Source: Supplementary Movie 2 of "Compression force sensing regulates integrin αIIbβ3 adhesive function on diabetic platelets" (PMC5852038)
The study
The authors make mice diabetic with streptozotocin and examine how mechanical forces and soluble agonists affect platelet adhesion and aggregation, in living mice and in vitro. In the 'needle in situ' model, a microinjector needle (tip 2–3 µm) is inserted into the lumen of a mesenteric vessel of an anaesthetised mouse to disturb flow locally, and the needle tip is watched for platelet aggregates.

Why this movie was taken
To compare interventions in diabetic mice. Four labelled panels: top left, vehicle (DMSO); top right, aspirin plus clopidogrel (200 and 3 mg/kg, oral); bottom left, TGX221, a PI3Kβ inhibitor (2.5 mg/kg); bottom right, PI3Kβ-/- mice. The first three are wild type; all are diabetic. Intravital DIC microscopy, 40× objective, greyscale, no fluorescent marker. About 2 min of filming after needle insertion; a clock is printed in at least the lower panels. Scale bars 50 µm. The file opens with a text card. Whether these vessels are venules or arterioles is not stated.

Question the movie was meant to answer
Does blocking or deleting PI3Kβ, or giving aspirin and clopidogrel, change platelet aggregate formation and stability at the needle tip in diabetic mice?

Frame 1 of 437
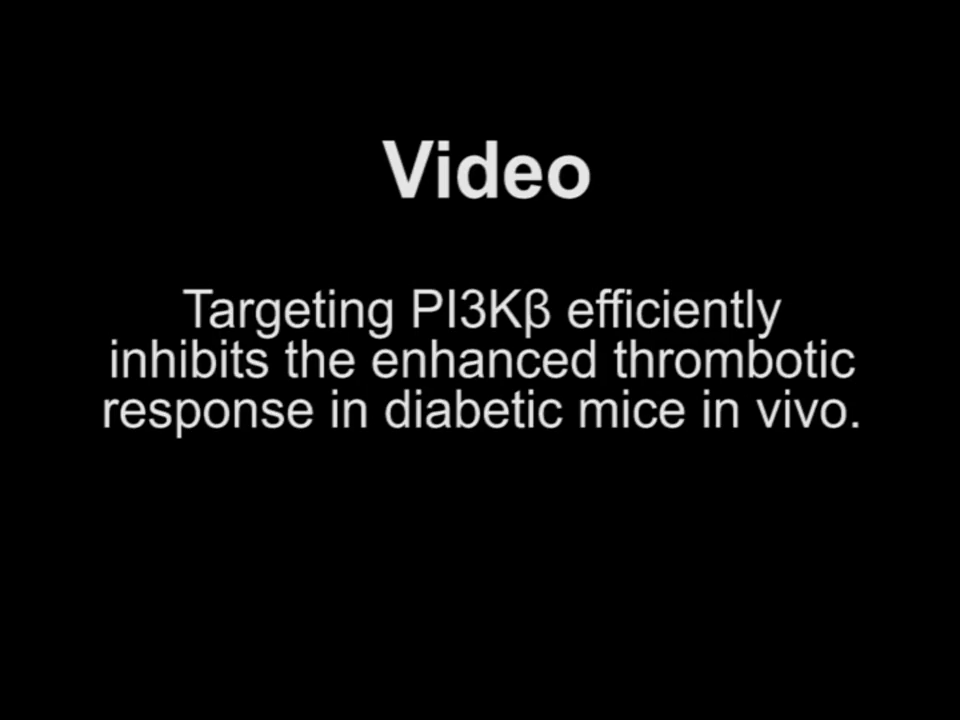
The system is flowing mouse blood meeting a sudden obstacle. In an intact mesenteric vessel, platelets stay quiescent, held so partly by endothelial nitric oxide and prostacyclin. A fine needle tip in the lumen disturbs local flow, making steep shear gradients and a sheltered pocket downstream. From other work, platelets in such zones tether through GPIb and von Willebrand factor, then bind one another through integrin αIIbβ3, at first reversibly. Whether an aggregate grows or sheds depends on how well those integrin bonds hold against drag. Two inputs strengthen them: soluble agonists, chiefly thromboxane A2 and ADP, and mechanical signalling through the adhesion receptors themselves. Aspirin blocks thromboxane synthesis and clopidogrel blocks the ADP receptor P2Y12, whereas PI3Kβ supports integrin activation downstream of both P2Y12 and adhesion receptors. Comparing the treatments therefore asks which input sustains aggregates in diabetes, although P2Y12 signalling overlaps both arms. The knockout also tests whether TGX221 acts through PI3Kβ.

No vessel or platelet is visible yet, so the state of the blood is unknown; the opening card gives only the authors' conclusion that targeting PI3Kβ inhibits the enhanced thrombotic response, a claim the coming panels must support.

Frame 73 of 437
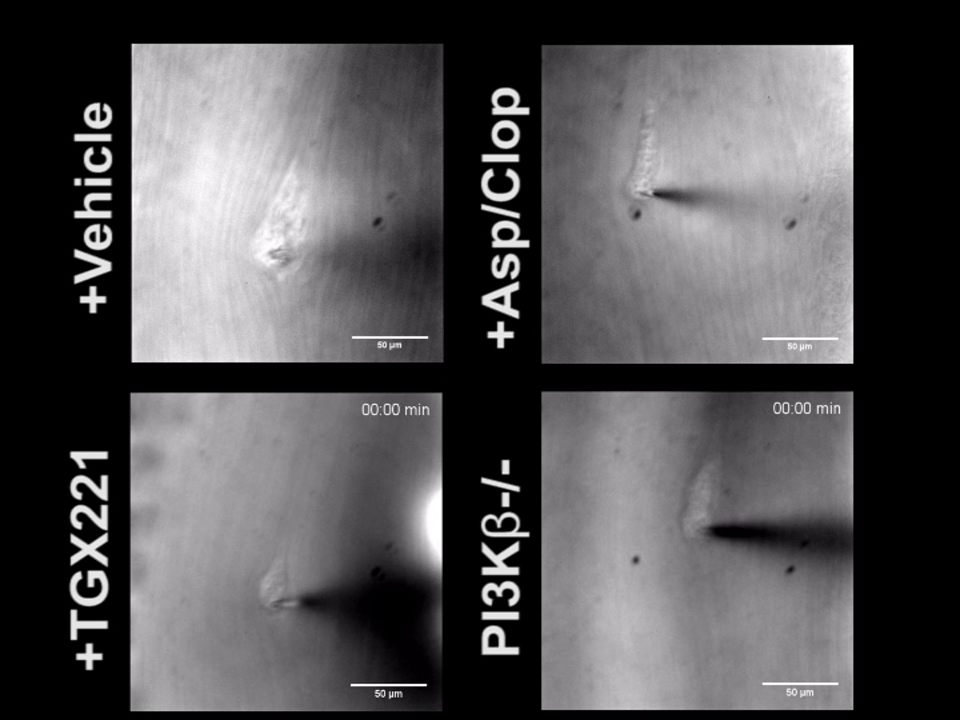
Platelets have already gathered at the needle tip in all four diabetic mice, although the lower clocks still read 00:00, so the earliest recruitment was missed or was very fast. Each aggregate tapers away from the needle along the flow streaks, as expected if platelets collect in the slower flow behind the tip; downstream is therefore probably toward the tapered end. The vehicle aggregate is the bulkiest, roughly 70 µm long and 35 µm wide, and the streaks curve around it, so it is now an obstacle itself. With aspirin plus clopidogrel, the aggregate is nearly as long but much thinner; the TGX221 aggregate is shortest, about 35 µm, and the knockout's is intermediate.

Initial capture thus does not strictly require PI3Kβ, nor full thromboxane and P2Y12 signalling, consistent with GPIb tethering and reversible integrin bonds. One time point cannot separate slower growth from shedding, and needle placement also differs between vessels.

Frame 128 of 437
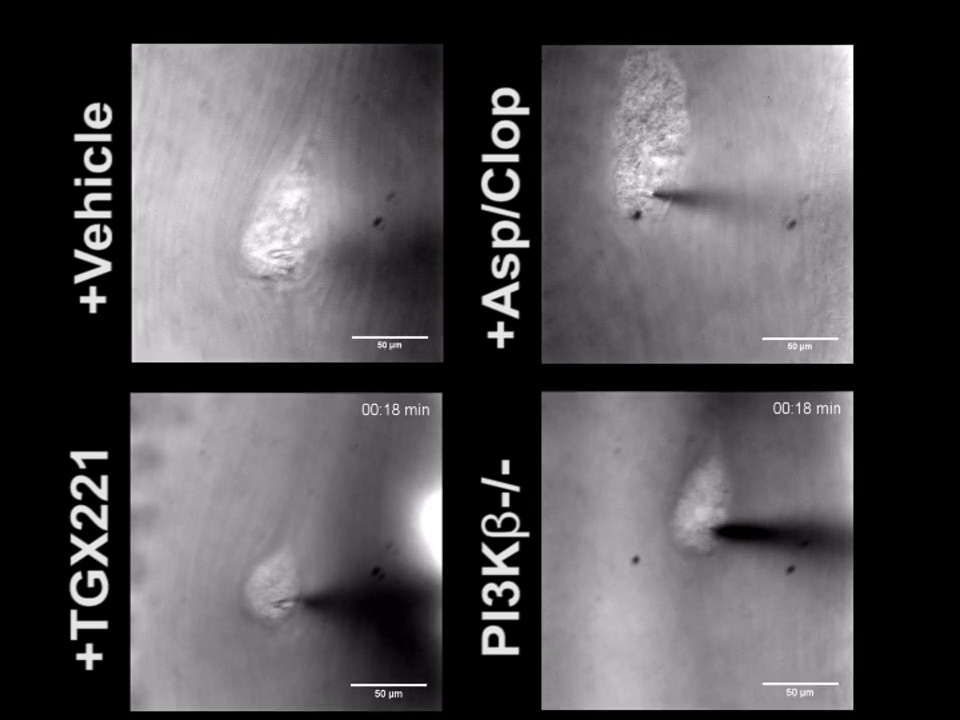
Platelets are now joining all four aggregates faster than drag removes them, with no clear shedding over these 18 seconds. The largest gain comes with aspirin plus clopidogrel: its narrow strand persists for about 5 seconds, then broadens first at its far downstream end, leaving a narrower neck near the needle that fills in later. The mass ends about 50 µm wide and 115 µm long, nearly at the edge of view, so the wake itself is capturing platelets and the early thinness was not a lasting restraint. Strong recruitment despite blocked thromboxane and P2Y12 signalling suggests that adhesion-receptor or mechanical signalling, or another agonist, suffices, unless the block is incomplete. Its coarse, granular texture may mean loosely packed platelets, but focus could contribute.

The vehicle aggregate widens more steadily to about 50 µm and also builds around the upstream side of the tip. The TGX221 and knockout aggregates grow too, but stay smaller, both about 35 to 40 µm wide, so losing PI3Kβ activity does not prevent early accumulation. Their similarity fits an on-target drug effect, though local flow may differ between vessels. Whether their bonds hold remains untested.

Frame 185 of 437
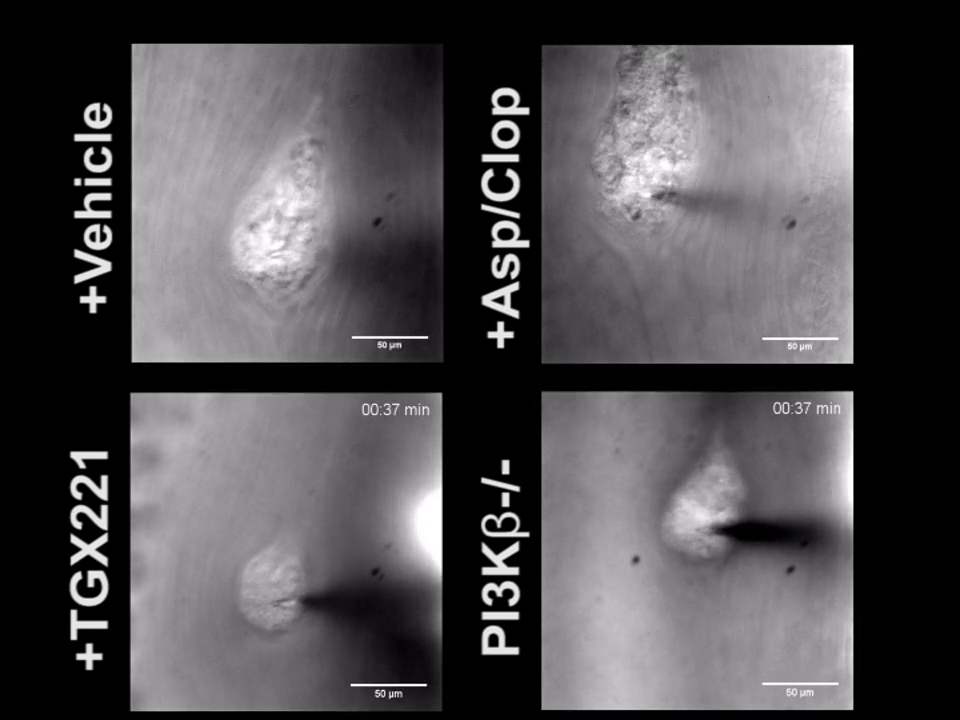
Platelet capture still outpaces loss in all four mice, and no detached clump is seen between 18 and 37 seconds. With vehicle, the aggregate widens from about 50 to 65 µm, its downstream tail thickens, and a granular fringe builds on its upstream face. Platelets must therefore be holding on where they meet oncoming flow, not only in the sheltered wake. The aspirin-clopidogrel aggregate reaches about 70 µm wide, but it is also packing down: granules in its wake move about 10 µm back toward the needle, against the flow, and draw closer together. Drag cannot do that, so platelet contraction is the likeliest cause. In other work, aspirin or P2Y12 block weakens such contraction without abolishing it [PMC6416331], so these drugs probably leave platelets able to pull on one another.

PI3Kβ loss is not equivalent in the two lower panels: the TGX221 aggregate reaches only about 40 µm and stays compact and blunt-ended, while the knockout's widens to about 55 µm with a downstream taper. Vessel flow, needle position, residual signalling through other PI3K isoforms or off-target inhibition could explain the gap. Slower growth so far says little about bond stability.

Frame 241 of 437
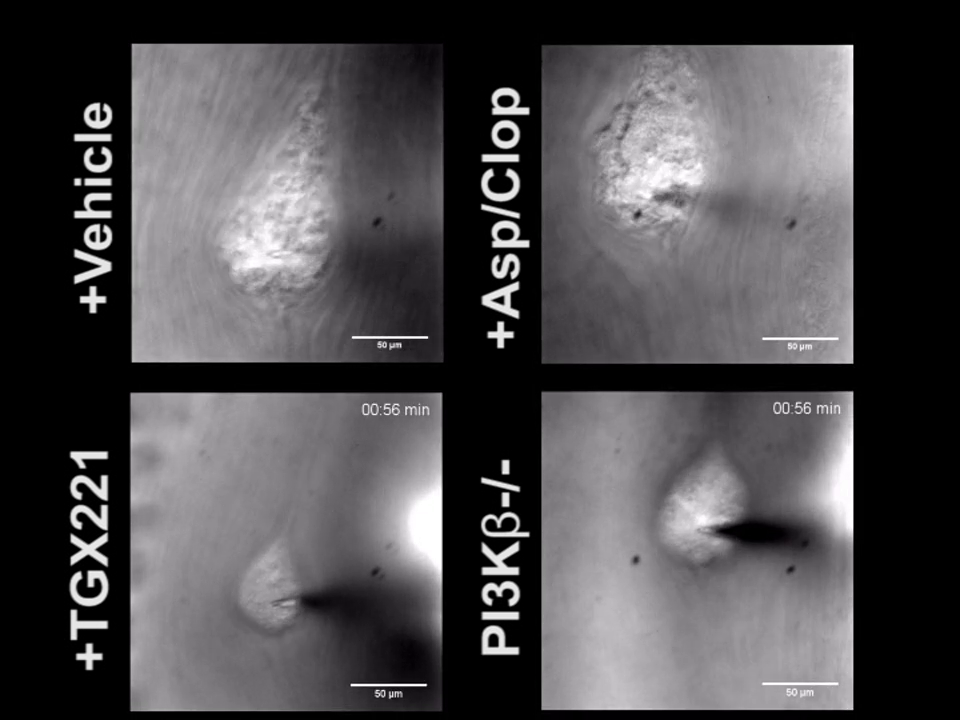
Diabetic platelets in the vehicle mouse are still being captured and held, while in both PI3Kβ-deficient settings gain has nearly stalled. The vehicle aggregate widens steadily from about 65 to 80 µm and its downstream tail thickens, so its integrin bonds are probably resisting the drag that comes with a larger obstacle. With aspirin plus clopidogrel, the body broadens only slightly, to about 75 µm, while its downstream part narrows to a taper. Its granules still creep toward the needle, by about 3 µm, and outward toward the needle-side flank, so packing continues but is slowing; some loose platelets may also have left.

The TGX221 aggregate stays near 40 µm wide, yet its outline is unsettled. It is pointed at about 00:45, rounded by 00:46, and pointed again by 00:52, as the downstream corner beside the needle recedes. Because width and length hardly change, this is reshaping or loss of a small, weakly held edge rather than a large breakaway. The knockout's body stays near 55–60 µm and its thin tail recedes. Arrivals and departures are therefore close to balanced in both, which fits weak retention as well as slow recruitment.

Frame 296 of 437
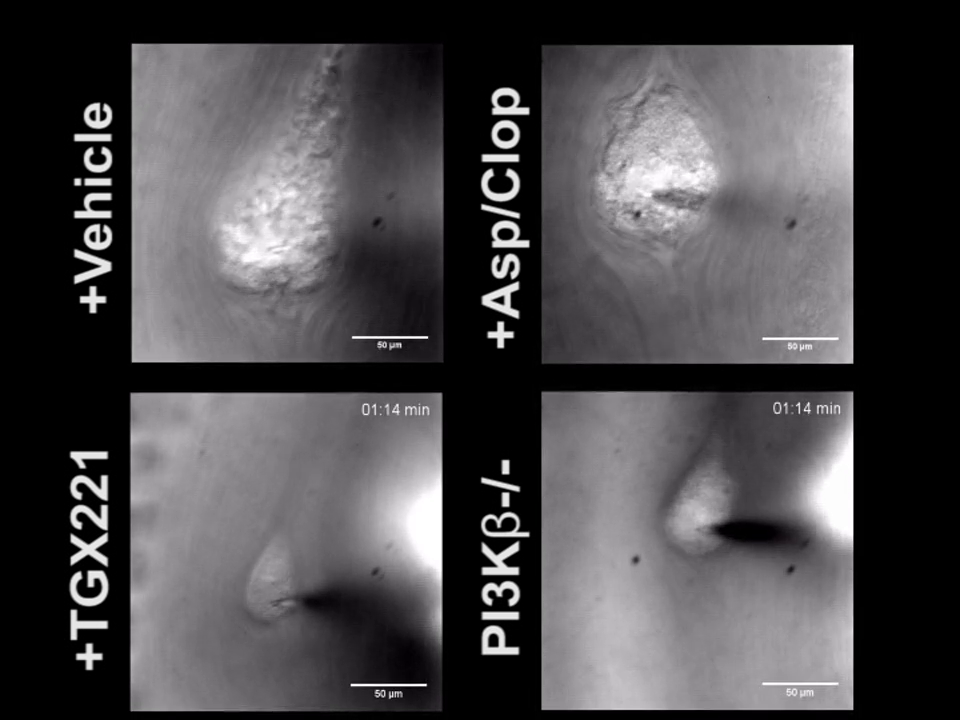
Platelet loss now exceeds capture in both PI3Kβ-deficient settings, whereas the vehicle aggregate still gains. The knockout's aggregate narrows from about 57 to 45 µm, mostly between 01:01 and 01:05, when the flank beside and downstream of the needle recedes. The TGX221 aggregate shrinks more slowly, to about 32 µm wide, and its upstream face retreats toward the needle. Inside both, platelets begin to slide downstream by 2–3 µm and spread apart along the flow while drawing in sideways. That is stretching by drag, the opposite of contraction, and it fits αIIbβ3 bonds that form but are poorly sustained without PI3Kβ. Similar net loss in both strengthens the on-target reading, despite their different peak sizes.

The vehicle aggregate reaches about 85 µm across and its tail now leaves the view; its core shows no such sliding. With aspirin plus clopidogrel, the main body keeps its roughly 80 µm width and has stopped packing, but between 01:06 and 01:07 it abruptly loses about 20 µm of its loose downstream tip. The tip partly rebuilds by 01:11, then is short again. Its core thus holds under treatment with both drugs, while its tail sheds and re-forms.

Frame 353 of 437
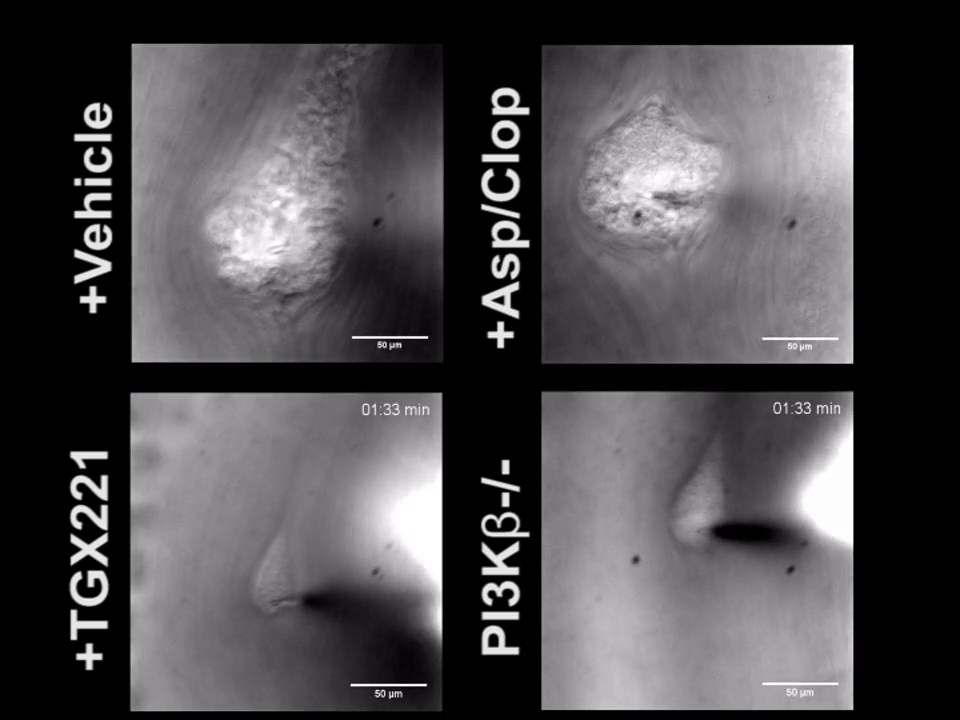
With aspirin plus clopidogrel, the aggregate now visibly sheds a piece. A clump roughly 25 µm across rides along its downstream flank toward the tip and is gone between 01:19 and 01:20, leaving a clean edge. A loose new tip then extends by about 01:28 and is gone by 01:30. The dense body nevertheless widens from about 80 to 95 µm, so platelets are probably added to the flanks, or the mass spreads, while its outer layer comes away. Weak cohesion between late-arriving platelets is plausible where thromboxane and P2Y12 signalling are blocked.

Both PI3Kβ-deficient aggregates keep losing platelets without an abrupt step. The TGX221 aggregate narrows from about 32 to 25 µm and the knockout's from about 45 to 34 µm, and both upstream faces retreat toward the needle. Their inner platelets slide downstream, about 9 µm in 19 seconds with TGX221 and more slowly in the knockout, and spread apart as they go. Platelets are thus yielding to drag and draining toward the wake tip, rather than contracting, which fits reports that PI3Kβ supports thrombus stability at high shear [PMC9105564]. The vehicle aggregate keeps gaining, to roughly 95 µm wide, with a thicker tail.

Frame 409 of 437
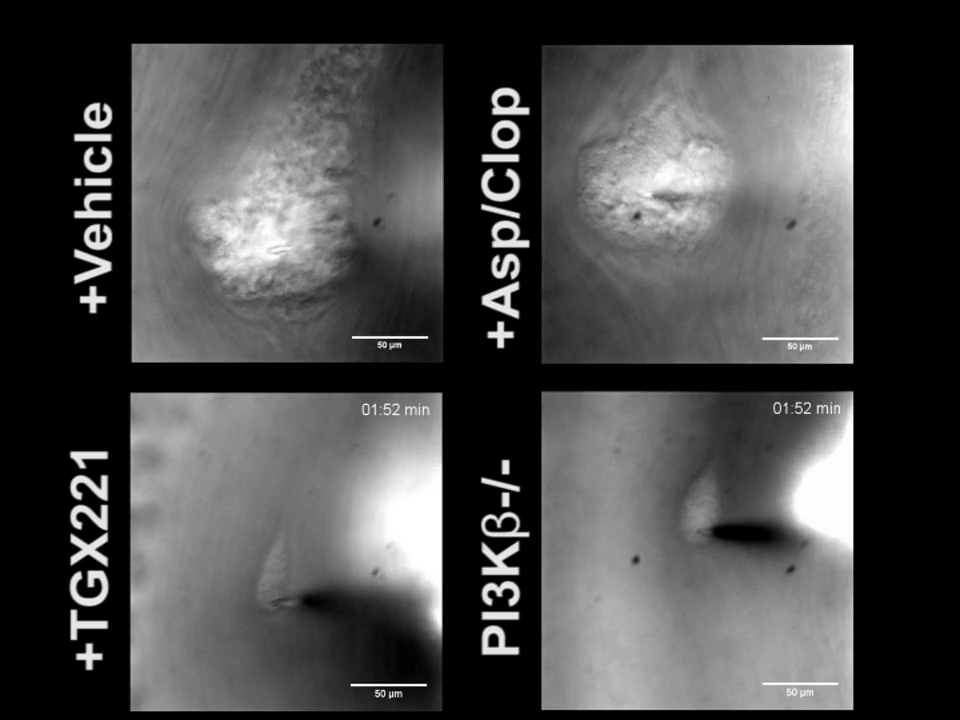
Platelet retention continues to fail in both PI3Kβ-deficient settings, although the needle still disturbs the flow, so a continuing mechanical stimulus does not rescue these aggregates. The knockout's aggregate narrows fairly steadily from about 34 to 25 µm. Its faint downstream wisp repeatedly lengthens and shortens by 10–20 µm and happens to be short at 01:52, so the wisp's length alone is no measure of loss; platelets there are probably joining and leaving within seconds. The TGX221 aggregate erodes more slowly, from about 25 to 20 µm, while its inner platelets slide another 8 µm or so downstream. The two now end up close in size despite different peaks, which favours a shared lack of PI3Kβ activity, probably acting through poorly sustained αIIbβ3 bonds.

The vehicle aggregate still gains, to roughly 105 µm wide, and its core stays in place. With aspirin plus clopidogrel, the body stays near 95–100 µm and its faint tip fluctuates without clear net loss. Divergence may be partly self-reinforcing: a large aggregate steepens shear around itself and recruits more platelets, whereas a shrinking one presents less of an obstacle.

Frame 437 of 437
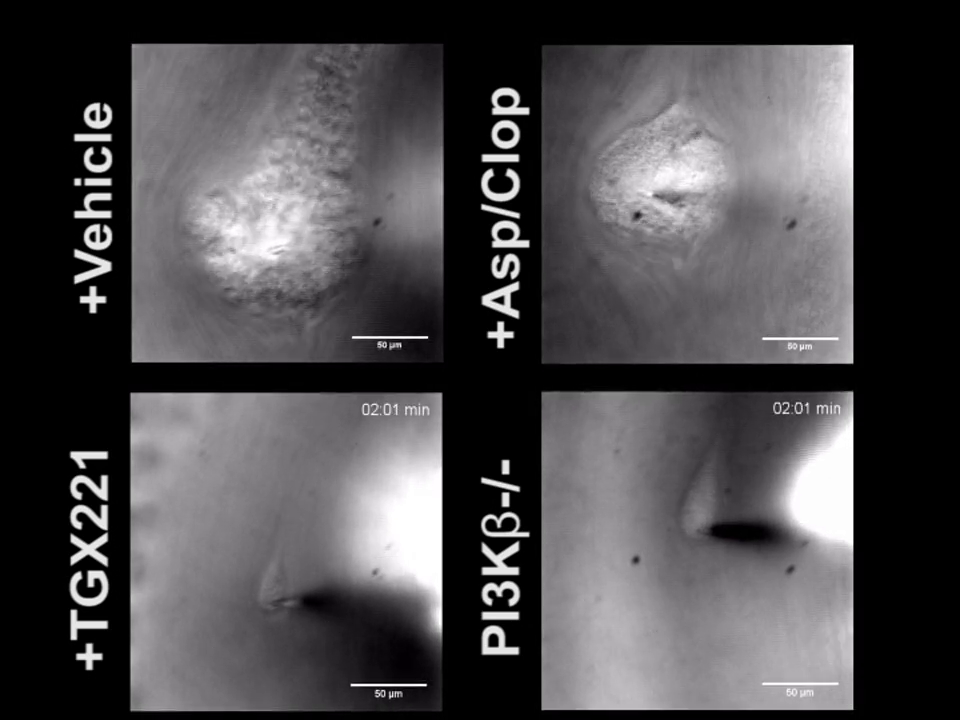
Platelet retention now separates the treatments. The vehicle aggregate still gains slightly, to about 110 µm wide. With aspirin plus clopidogrel, the mass slowly recedes from about 98 to 90 µm, mainly on the flank away from the needle, and its outline becomes smoother. Its granules drift slightly downstream rather than drawing in toward the needle, so loss of the outer layer is more likely than renewed compaction; the core still holds.

The TGX221 remnant becomes fainter and shortens by about 15 µm at about 01:59, then stays short for the last two seconds. That suits loss of the stretched tip, though so brief a view cannot show that it would not re-form. The knockout barely narrows, and its faint tip extends again by 10–15 µm.

Over two minutes, both PI3Kβ-deficient settings captured platelets but failed to keep most of them, probably through poorly sustained αIIbβ3 bonds, whereas aspirin plus clopidogrel left a large aggregate. This shows one vessel per condition and no non-diabetic control, so it cannot show that the response is enhanced by diabetes.

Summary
A needle tip in a flowing mesenteric vessel disturbs flow, so platelets collect on it and in its wake. From other work, they tether through GPIb and von Willebrand factor and hold together through αIIbβ3; net size reflects capture against loss to drag. All four diabetic mice already had aggregates at 00:00, and all grew by 00:18. The vehicle aggregate kept growing, from about 35 µm wide to 80 µm at 00:56 and 110 µm at 02:01, and it also built upstream. The aspirin-clopidogrel aggregate started thin, filled its wake, packed down toward the needle until about 01:00, and reached about 95 µm by 01:33. It shed tip material at 01:06–01:07 and a clump of roughly 25 µm at 01:19–01:20, and ended near 90 µm. The TGX221 aggregate peaked near 40 µm and the knockout's near 55–60 µm, at about 00:45–00:56. Both then stretched downstream and eroded gradually to small wedges, about 20 and 25 µm wide at 02:01. Upper-panel times assume that those panels share the lower clocks.

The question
Partly answered. In these vessels, inhibiting or deleting PI3Kβ allowed aggregates to form but limited their size and stability: frames 128 and 241 show formation, and frames 353 and 437 show net loss. Aspirin plus clopidogrel did not prevent a large aggregate, which persisted in frame 437 although its tail and outer layer shed. The agreement between drug and knockout favours an on-target effect, and PI3Kβ is reported to support thrombus stability at high shear [PMC9105564]. The paper's Supplementary Movie 1 gives a useful reference: a non-diabetic aggregate peaks near 50 µm at about 01:13 and erodes to about 25 µm by 03:01, while the diabetic one stays large. PI3Kβ loss thus makes diabetic aggregates behave roughly like that non-diabetic one. However, there is one vessel per condition, flow and needle position are uncontrolled, and no non-diabetic mouse is shown here. Weak αIIbβ3 bonds are inferred, not seen, and this movie alone cannot show that diabetes enhances the response.

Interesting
1. Platelets lacking PI3Kβ activity accumulate for about 45–60 seconds before net loss begins. The non-diabetic aggregate in Movie 1 also rises and falls, with no inhibitor named, so transience is not peculiar to PI3Kβ loss; PI3Kβ may be what lets diabetic aggregates persist. The timing is clear, the cause only moderately likely. Labelled platelets with an active-αIIbβ3 probe, in diabetic and non-diabetic mice with and without TGX221, could separate arrivals from departures.

2. The aspirin-clopidogrel aggregate packs down against the flow: granules in its wake move 15–20 µm toward the needle between about 00:13 and 01:00, yet its outer layer later sheds. Platelet contraction is the likeliest cause; aspirin and P2Y12 block reduce such force elsewhere [PMC6416331], so how much remains here is unknown. I am confident of the movement, less so of the cause. Imaging with a myosin inhibitor and a P-selectin label would test whether an activated core contracts beneath a loose shell.

3. Platelets inside both PI3Kβ-deficient aggregates slide downstream as these shrink, at up to about 0.5 µm per second, and spread apart, while the vehicle core does not. They may creep because bonds keep breaking and re-forming under drag, with the sheltered wedge lasting longest. I am confident of the sliding, uncertain of the reason. Microfluidic obstacles with controlled shear, sparse platelet labels and PI3K isoform inhibitors could distinguish bond slippage from detachment and re-capture.

